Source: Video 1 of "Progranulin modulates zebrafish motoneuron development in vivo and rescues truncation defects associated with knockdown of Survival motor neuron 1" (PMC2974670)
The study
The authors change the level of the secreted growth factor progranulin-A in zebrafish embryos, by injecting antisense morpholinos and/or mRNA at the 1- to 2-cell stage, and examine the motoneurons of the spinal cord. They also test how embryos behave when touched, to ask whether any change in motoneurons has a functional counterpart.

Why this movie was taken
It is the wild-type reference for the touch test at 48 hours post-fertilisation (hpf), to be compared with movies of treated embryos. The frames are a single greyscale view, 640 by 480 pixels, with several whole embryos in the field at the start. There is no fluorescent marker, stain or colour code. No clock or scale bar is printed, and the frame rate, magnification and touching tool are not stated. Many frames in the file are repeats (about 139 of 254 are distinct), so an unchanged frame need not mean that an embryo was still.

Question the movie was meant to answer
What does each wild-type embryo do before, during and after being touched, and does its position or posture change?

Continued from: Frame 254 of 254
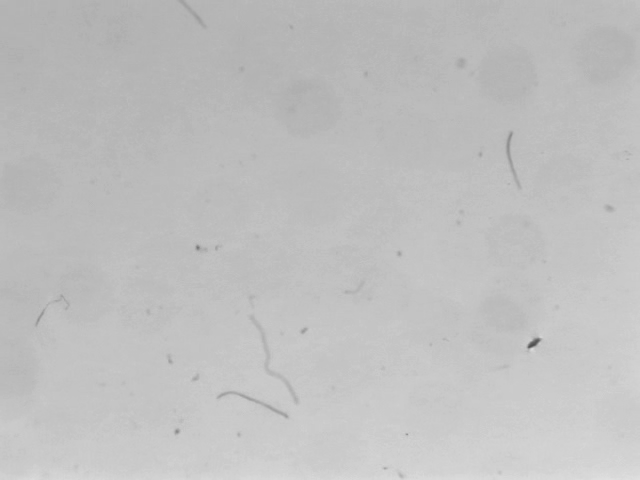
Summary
Touch escape is a reflex chain. In zebrafish, Rohon-Beard or trigeminal endings sense skin contact and excite hindbrain and spinal neurons, which drive motoneurons and myotomes alternately on each side. The movie shows only the behaviour, timed here by frame number because no clock is given.

Four wild-type embryos lay straight and quiet on their sides until the tool reached them. The first launched between frames 66 and 68, turned by about a right angle, travelled about one body length, and had all but settled by frame 80. The second launched between 110 and 112 and was out of view by about 118. The first then escaped again between 152 and 154 and had left by 164, so its circuit had recovered. The third launched between 192 and 194 and the fourth between 220 and 222, its tail gone by 230. Smeared trunks and an S-shaped body fit alternating, head-to-tail motoneuron drive. No embryo returned by frame 254.

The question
The movie answers this partly. Before touch, every embryo holds its place and a straight posture (frames 1–34, and later for those still waiting). With the tip over the head or nearby, each launches within one step between distinct images, bends and swims away (66–74, 110–118, 152–164, 192–204, 220–230). Position changes in all five escapes. Posture returns to straight where the end is visible, in the first embryo's first bout (74–80).

"During" is least clear: the tool hides the skin, surface refraction distorts trunks, and sampling misses the opening bend. Contact is inferred from launch. Four bouts end off-screen, so full distance and duration are unknown. In the companion progranulin-A knockdown movie at this age, the embryos move when prodded, but all five are still in the field at the end; one movie of each kind cannot measure the size of the difference.

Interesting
1. Launches with the tip near the head gave different headings: about a right angle in the first embryo, a moderate turn in the second, almost none in the third, and near reversal in the fourth and in the first embryo's second bout. That last reversal built up over three successive images, so steering during the swim adds to the opening bend. Contact site or force may select different hindbrain neurons. The differences are fairly clear, the cause is not. High-speed filming of calibrated head touches, with Mauthner cell ablation, would test this.

2. Neighbours' swims, and an embryo lying across another's tail, triggered no visible escape, though wake moved debris and one crossed tail was left displaced by a few hundredths of a body length. Escape may need stronger skin deformation, or flow sensing may be immature; lateral-line bursts away from suction are described at five days [PMC3343021]. I am confident of the missing response, less of the reason. Graded water jets and touches, with calcium imaging of Rohon-Beard and lateral-line neurons, could separate these.

3. Embryos resting on their sides showed bends in the viewing plane while swimming (clearest at frames 68 and 224), so they probably rolled partly upright. The first was back on its side by 72–76, and the fourth's yolk bulged to one side by 226, so the roll was brief. Balance is reported from about three days, and vestibular eye movements were absent at 60 hours [PMC2941499], so the roll may come from the force of the bends rather than a righting reflex. This is tentative. Two-camera filming of normal embryos and embryos lacking utricular otoliths would test it.

